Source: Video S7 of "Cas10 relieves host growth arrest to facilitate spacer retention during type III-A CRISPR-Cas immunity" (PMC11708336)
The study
The authors infect Staphylococcus aureus RN4220 carrying a plasmid-borne S. epidermidis type III-A CRISPR system with phage, and test how the target's position in the phage genome and the activities of Cas10 (ssDNase) and Csm6 (non-specific RNase) affect the host cells.

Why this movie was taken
It is one of a set comparing spacers and CRISPR mutants. These cells carry cas10HD, which abolishes Cas10 nuclease activity (Csm6 is intact), and spacer spc15, which targets a transcript made early in infection. The phage, ΦNM4γ4gfp, carries gfp, so green reports phage gene expression in a cell. Single field in a microfluidic chamber at 37 °C: phase contrast every 2 min, GFP every 10 min. Medium flows for about 2 h, phage is supplied for 20 min, then medium again. Printed labels run from "0 min pre-infection" to "600 min post-infection"; frame count suggests about 720 min in all. Scale bar 10 µm.

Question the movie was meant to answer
What happens to cell growth, division, survival and green fluorescence after phage is added, and do all cells behave alike?

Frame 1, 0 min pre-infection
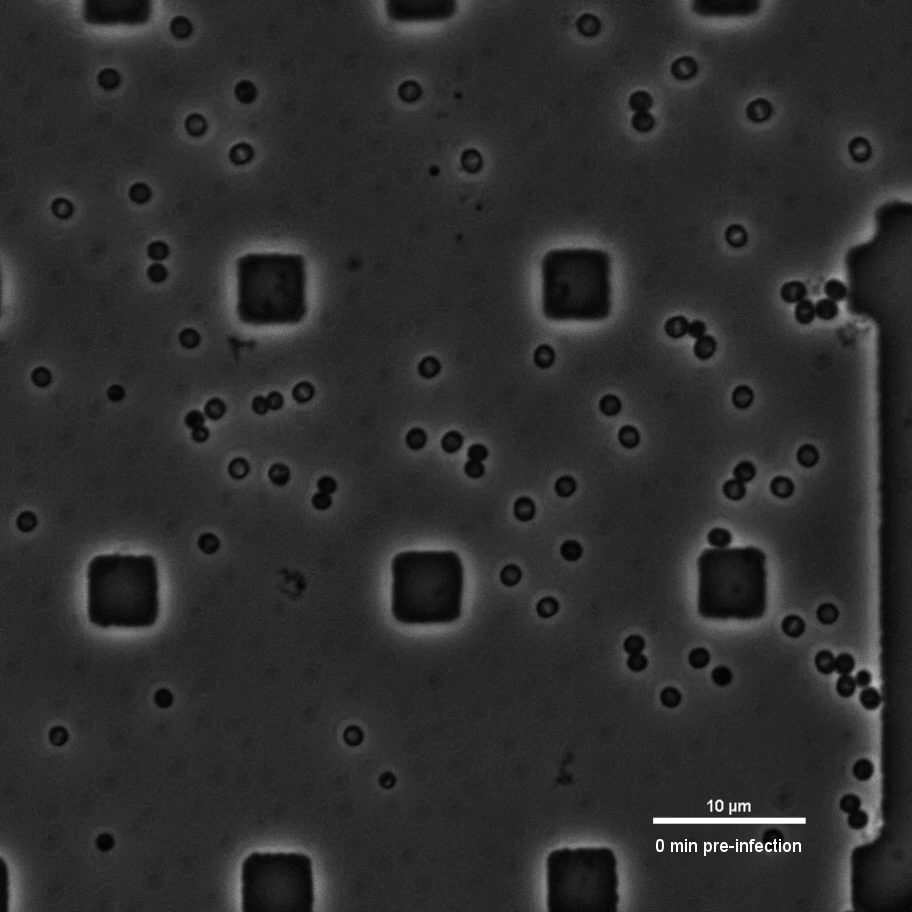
These round *Staphylococcus aureus* cells each carry a plasmid-borne immune system that recognises phage RNA. From other work on type III-A systems, the Cas10-Csm complex uses its guide RNA to bind a matching phage transcript. Binding normally switches on two activities of Cas10: it cuts single-stranded DNA, and it makes cyclic oligoadenylates that activate Csm6, an RNase that degrades host and phage transcripts alike. The cas10HD mutation removes the first, so these cells can sense phage and fire Csm6 but cannot use Cas10 to destroy the phage genome. Because spc15 targets an early transcript, Csm6 should act soon after injection. The experiment asks whether RNA degradation alone lets cells keep growing, holds them in arrest, or fails and ends in lysis, with GFP reporting phage gene expression.

For now the population is uninfected and sparse. The cells are phase-dark and intact, about 1.5 µm across, mostly single, with some pairs and small clusters. The pairs, and faint bands across a few cells that are probably septa, suggest division is under way or recently completed, though one frame cannot show growth. No cell shows GFP, as expected before phage arrives. The coming two hours of medium will provide the growth baseline.

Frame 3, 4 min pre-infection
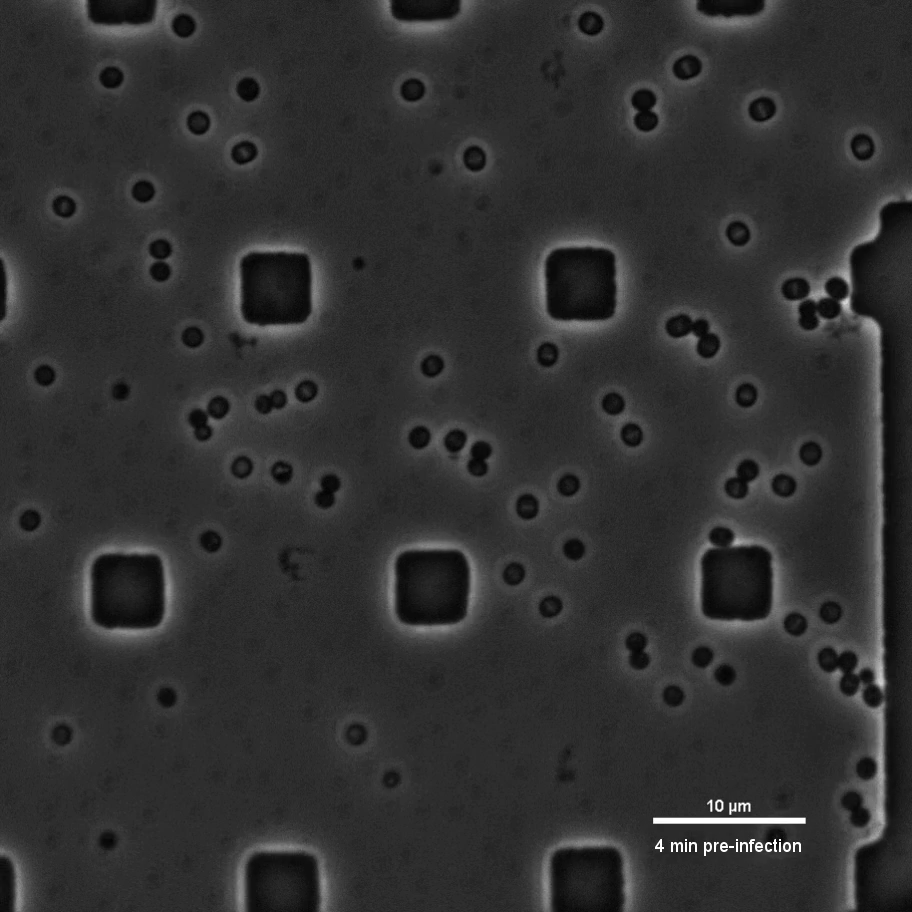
The uninfected cells are dividing: in the small cluster beside the chamber wall, one round coccus has become two touching daughters. It already looked elongated and notched at 2 min and is clearly two-lobed by 4 min. This supports the earlier reading that the population is cycling. In other work, *S. aureus* builds a complete septum across the sphere while the outer wall still holds the daughters together. The peripheral wall then cracks and the daughters pop apart within milliseconds, often staying hinged on one side. A rapid split like that probably happened here, but 2-min sampling cannot resolve it. The daughters remain in contact, which is how such clusters form.

The other cells stay intact and in place, several still with a midline band that is probably a septum. A focus shift alters their contrast, so four minutes is too short to judge enlargement. No GFP or lysis is visible before phage.

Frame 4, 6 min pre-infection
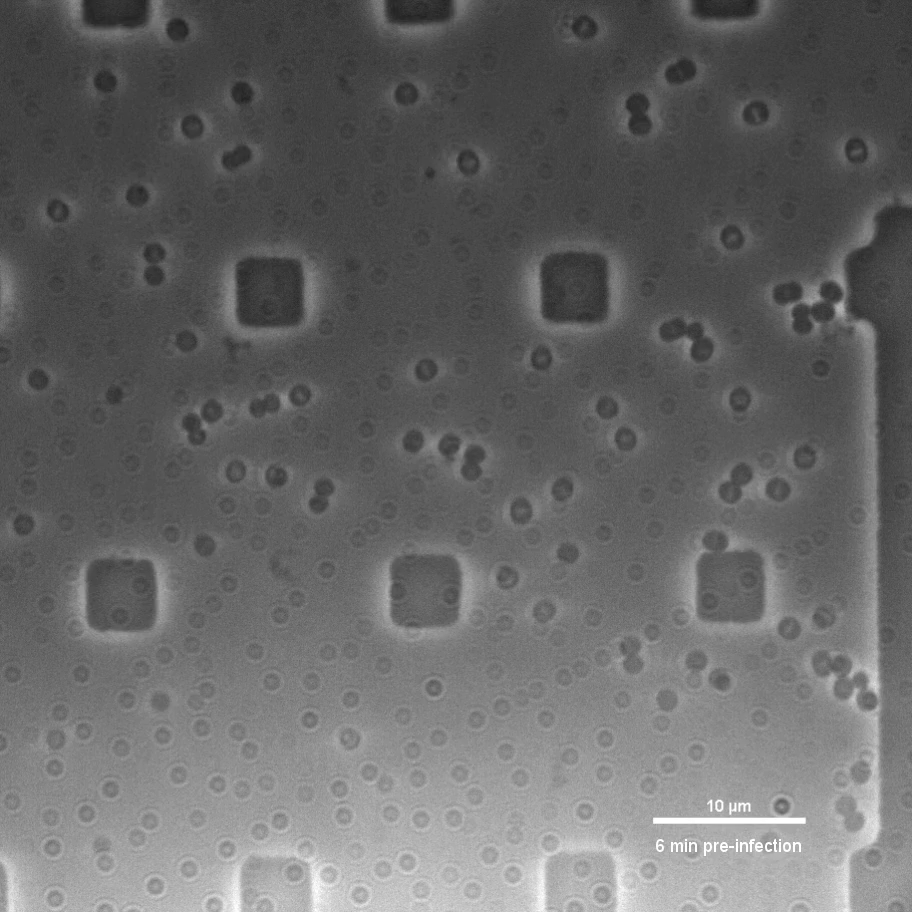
Several more cells have completed division, and these splits support the earlier reading of the midline bands as septa. Two isolated cocci near the top of the field each carried a band at 4 min and are now two-lobed pairs. An elongated cell in the cluster by the wall has also become a visible doublet. In each case the daughters stay attached, as expected if the peripheral wall splits along a finished septum but leaves a hinge. Other banded cells have not split, so the population is cycling asynchronously.

The many faint, cell-sized rings that appear at once are not offspring: they are far too numerous for two minutes of growth, and some overlie the support pillars. They are probably cells out of focus at another depth, perhaps carried in the flow outside the trapping layer. The uneven brightening that came with them makes fading of the lower cells unreliable as evidence of lysis.

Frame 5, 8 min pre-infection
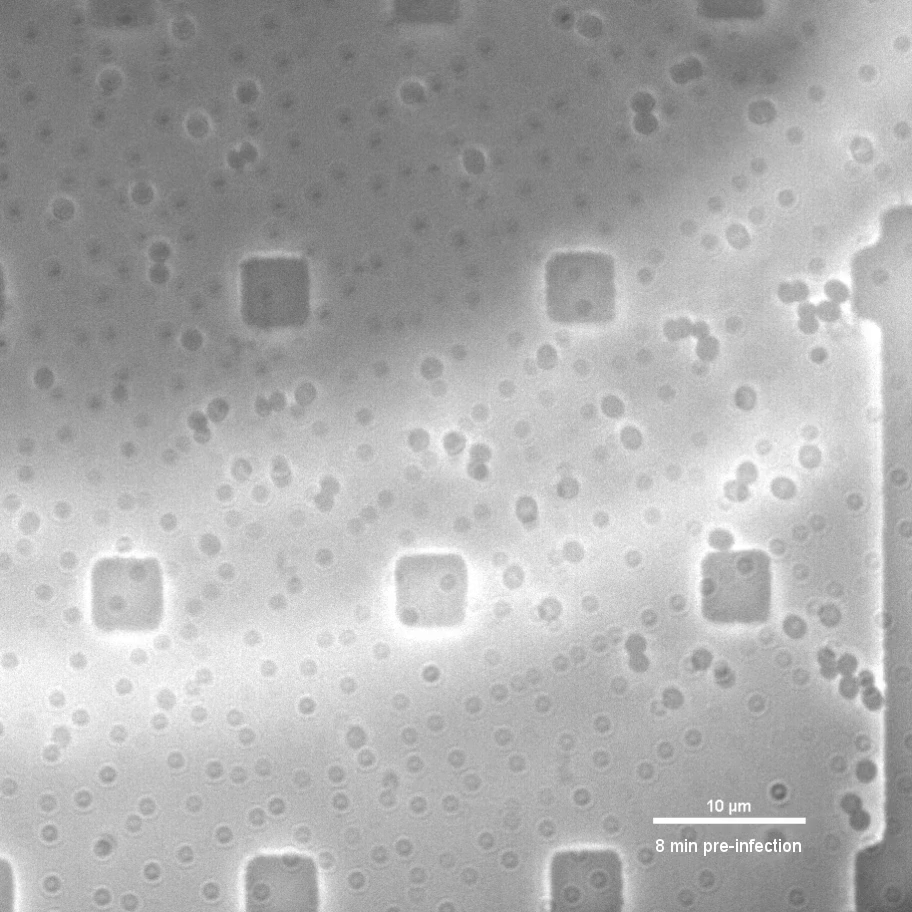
The uninfected cells keep dividing at staggered times. In the lower cluster beside the chamber wall, an oval cell now looks notched and two-lobed, probably because daughters have separated along a completed septum. An overlapping out-of-focus cell could mimic this, so the split needs to persist in later frames. An elongated cell in the cluster nearer the middle also shows a clearer cleft. Most other cocci have not split and hold their places relative to the pillars, so there is no sign of detachment or death. Their paler look accompanies the shift in focus and lighting and does not indicate lysis.

The faint rings now look less like cells carried in flow, as I suggested at 6 min. Many keep their arrangement and shift together by about 1 µm relative to the pillars, which fits objects attached to another surface. They should stay out of the growth baseline. No GFP is visible.

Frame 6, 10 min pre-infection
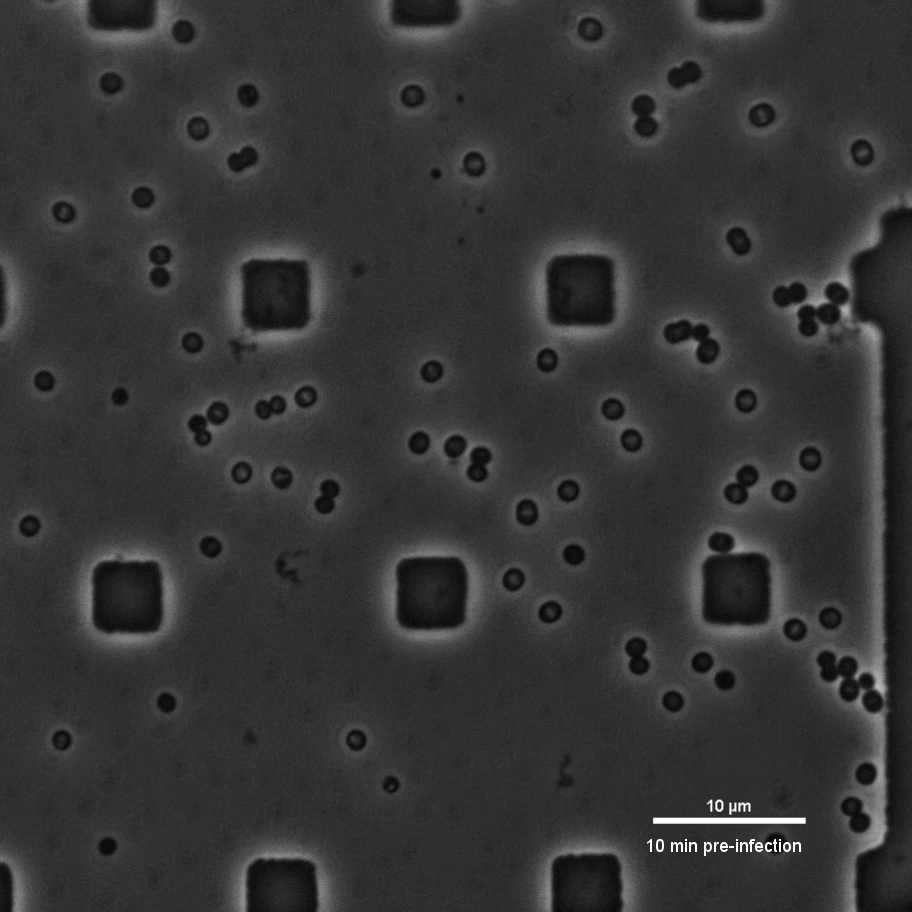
The uninfected cells are still dividing out of step with one another. An isolated coccus in the upper right, a single oval at 8 min, is now two-lobed with its daughters attached, so its septum has probably just split. The doublet in the lower cluster beside the wall has persisted and is clearer, which supports the division I reported tentatively at 8 min. Other cocci remain single, several with a pale midline band that fits a septum awaiting separation, including one left of centre. That cell looked elongated at 8 min but is now a single round cell, so an overlapping ring probably created the false shape.

The faint rings disappeared together as focus returned, which supports an out-of-focus layer rather than offspring. The cells that looked pale are phase-dark again, confirming that they had not lysed. There is no GFP, as expected before phage.

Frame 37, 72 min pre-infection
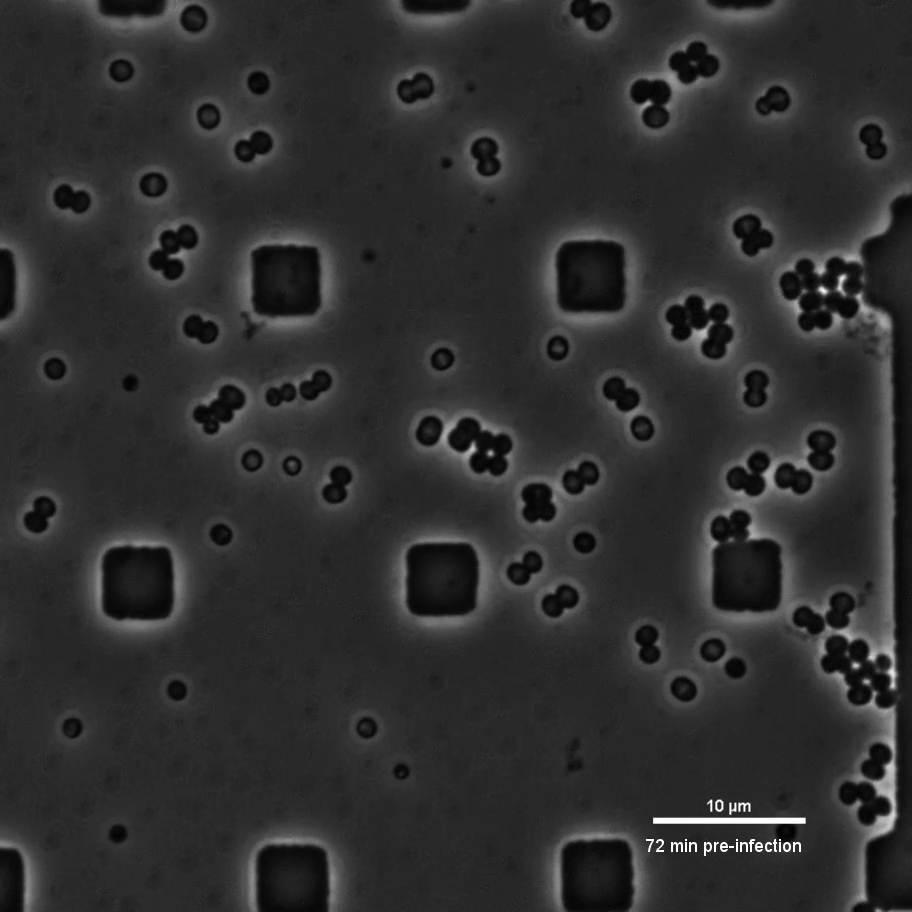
The uninfected cells are now growing through successive division cycles. Most single cocci have become attached pairs, and clusters beside the wall have roughly doubled in cell number. One banded coccus right of centre became a doublet by about 20–24 min and a compact four-cell group by 72 min, with early four-lobed outlines at about 56–64 min. Its daughters therefore took roughly 40 min to divide again, but they are the fast ones: most neighbouring pairs formed at 24–40 min have not divided yet, so the usual cycle is longer. The new cleavage planes lie across the first, as expected for *S. aureus*, in which each division plane is perpendicular to the previous one (PMC7427965). Incomplete separation builds microcolonies rather than dispersing cells.

Growth is uneven before phage arrives. Several isolated cocci, mainly in the lower left, have not divided in over an hour, so they may be slow, dormant or nonviable. Some kept a midline mark without splitting, so such bands are weaker evidence of imminent separation than I implied. Later non-division will need comparison with this background. No lysis or GFP is evident.

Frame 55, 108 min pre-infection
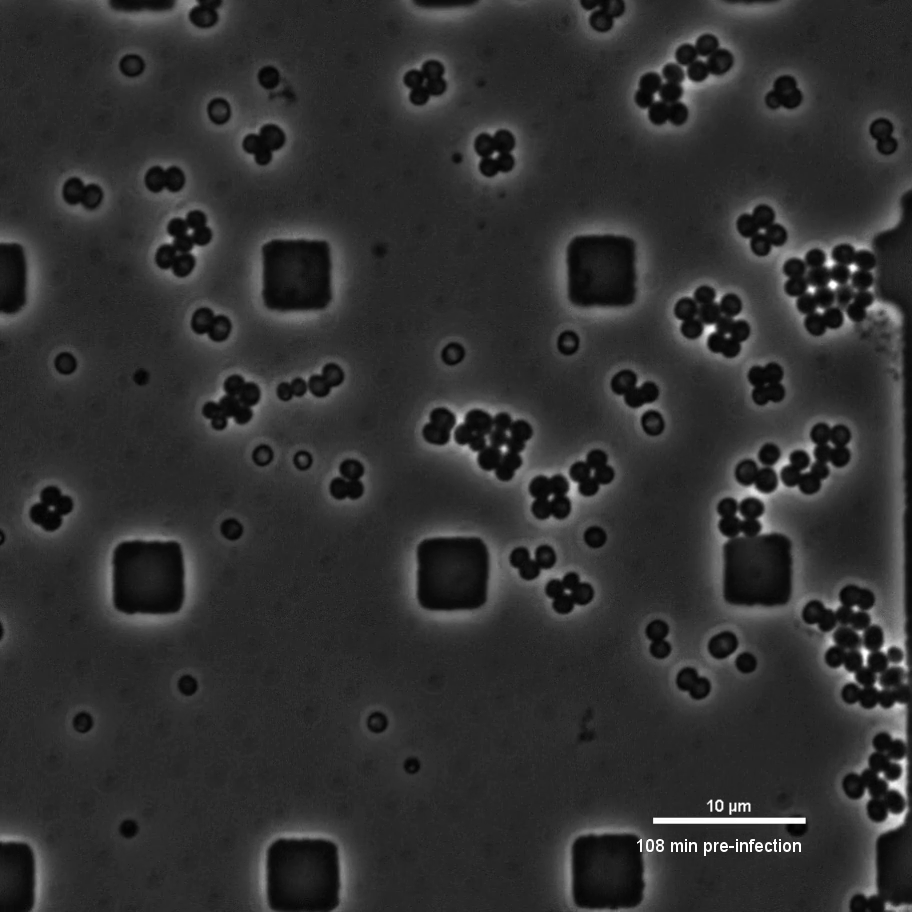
The uninfected population is still growing in its active fraction, and many attached pairs have become four-cell groups. These second divisions set a better growth baseline: pairs formed at about 24–40 min mostly divided again at 80–108 min, so a typical cycle here lasts roughly 50–80 min, not the 40 min of the fastest lineage. Sister cells often divide close together: the isolated doublet near the right wall stays two-celled until about 102 min, then is four-lobed by 108. Elsewhere one sister goes first, leaving trios, so cycle timing drifts even between siblings.

The four-cell group I followed earlier remains four cells, but each is visibly larger and they have spread into a square. These cocci are therefore in the growth phase between splits, and even this fast lineage has now gone more than about 45 min without dividing.

Two single cocci, one upper left and one lower right, became doublets by about 96 min, so some late starters were delayed rather than dead. Most lower-left singles remain undivided, and a banded coccus right of centre has kept its midline mark throughout. No lysis or GFP is visible, so phage will meet a mixed population of dividing and apparently inactive cells.

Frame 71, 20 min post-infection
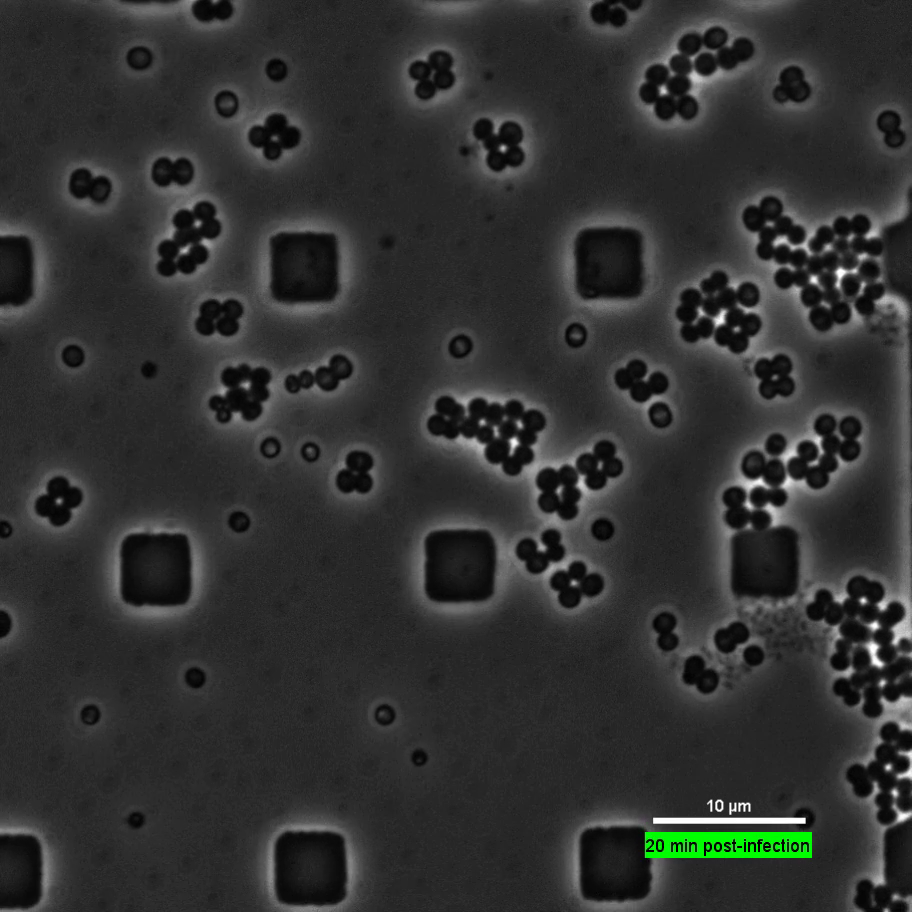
The population is still growing and dividing through the 20 min phage supply, so exposure has not caused an immediate, population-wide arrest. A doublet left of centre became a four-cell group around phage arrival. Afterwards, a coccus in the group above the right-hand pillar split by 10 min, and one sister in a doublet near the lower wall cluster became two-lobed between 14 and 20 min. These last divisions may complete septa begun before infection, so they do not show that biosynthesis is unaffected.

No GFP or clear lysis is visible. Phage may have adsorbed and injected, but the movie cannot yet show which cells are infected. Neither an early Csm6 response nor a lag before detectable GFP can be excluded. Granular material appears between the pillar and wall cluster by 10 min and spreads among nearby cells, which remain intact. It is probably debris delivered by flow, perhaps with the phage preparation, rather than local lysis. Several isolated cocci remain undivided, as before infection, so their inactivity cannot be attributed to immunity.

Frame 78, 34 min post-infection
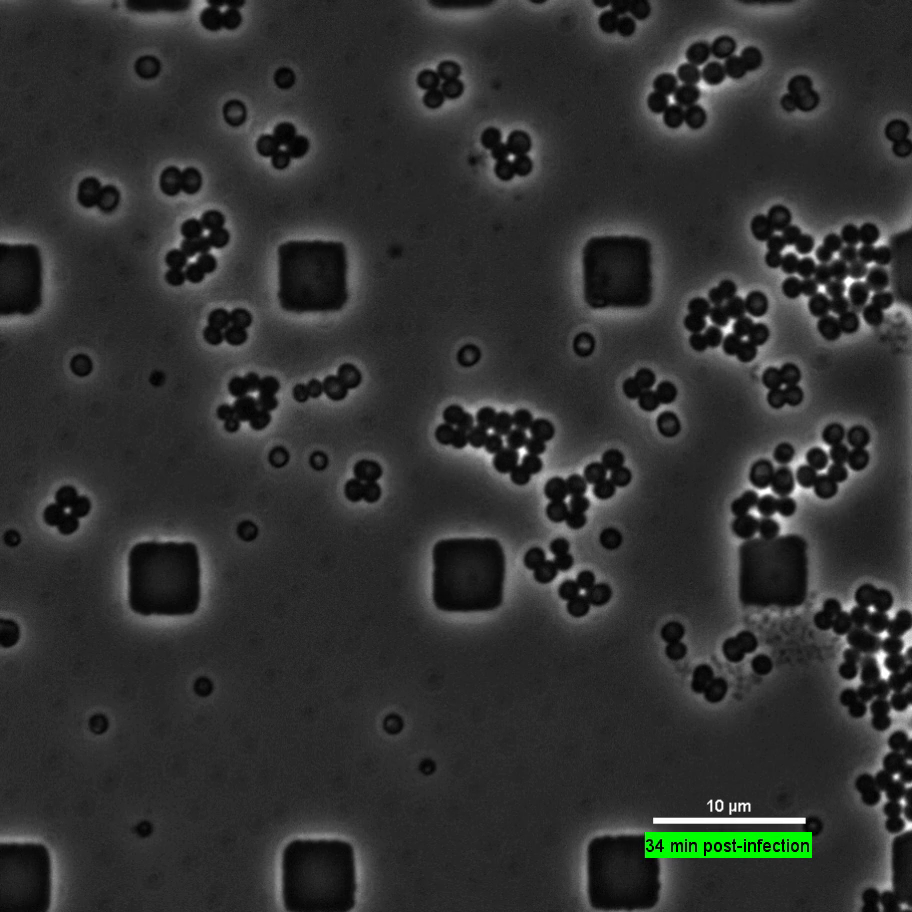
The dividing population has now nearly stopped, probably because infected cells have entered a dormancy-like arrest. The number of resolvable cells rose by roughly 13% in the 20 min before phage and 5% during its supply, but is almost flat now; the four-cell groups, attached pairs and larger clusters keep essentially the same outlines. I can follow one convincing new split, in the group above the right-hand pillar between 28 and 34 min. With asynchronous cycles of roughly an hour, 14 min is a short test, but a fair number of the active cells should still have divided. The slowdown also strengthens the idea that the divisions seen during phage supply were completing septa begun earlier.

Csm6 is the leading candidate: once spc15 has led Cas10-Csm to the early transcript, RNA cleavage could deplete host and phage messages together, blocking new protein synthesis while leaving walls intact. Phage takeover of the host, or a response to the medium switch, could also slow growth, so this movie alone cannot assign the cause. No GFP is visible. In the companion movie of cas10HD cells carrying spc47, many cells are already GFP-positive by 20–34 min, so its absence here suggests suppressed phage expression more than an early stage of infection. Slightly paler interiors in some cells may be focus.

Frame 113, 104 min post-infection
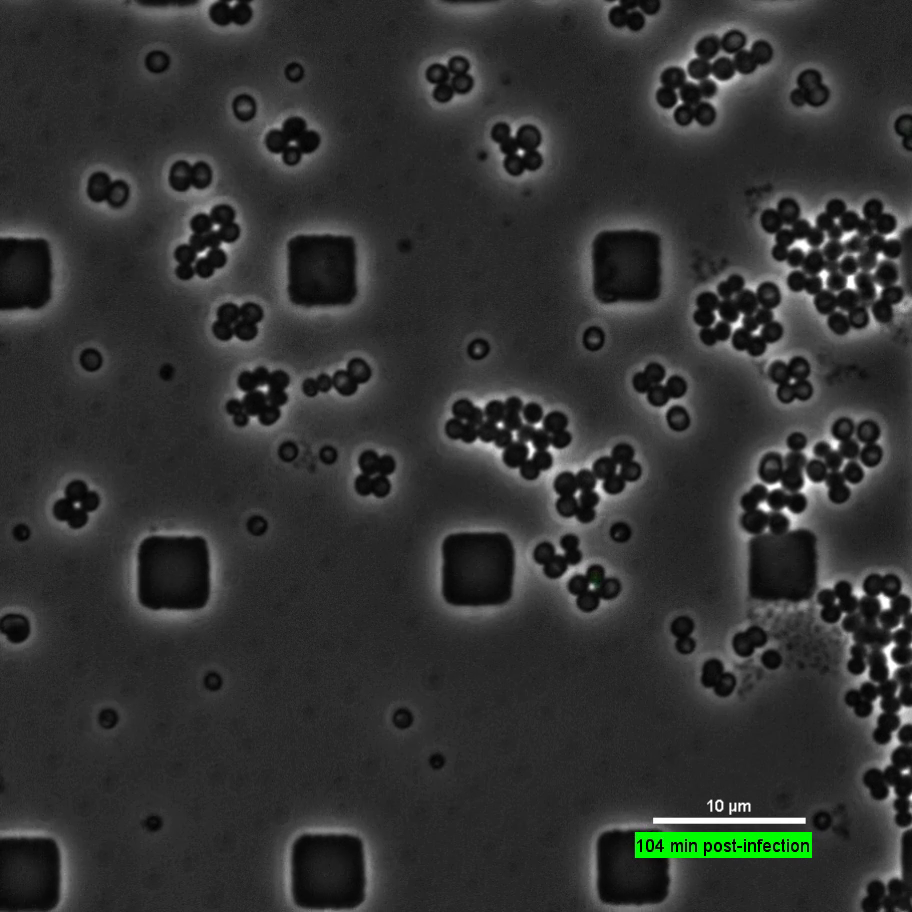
The culture remains in a prolonged, largely intact arrest. Most doublets and four-cell groups keep the same members for 70 minutes, a little more than one normal cycle. A few extra lobes in the larger clusters, including the chain above the right-hand pillar by about 58 min, look like residual divisions, so the halt is strong but not absolute. This fits Csm6 suppressing both host growth and the phage programme, although the movie does not measure RNA directly. The one sudden loss is in a coccus that was already inactive: a dark single near the top left, which never divided before phage, shrinks between 58 and 62 min to a small ring and stays that way. It probably collapsed or lysed, but whether phage caused it is unclear.

A few cells have now diverged. A GFP signal appears from about 92–100 min in one cell of a four-cell group beside the central pillar, while its sisters stay dark, and a still fainter one is just detectable in a doublet at the right edge. These cells are expressing phage genes despite immunity. Because cas10HD cannot cut DNA, an intact phage genome could probably outlast the RNA defence; a heavier phage load, weaker interference or a target mutation could also explain it.

New granules settle near several groups whose cells remain intact, so they are probably flow-borne debris.

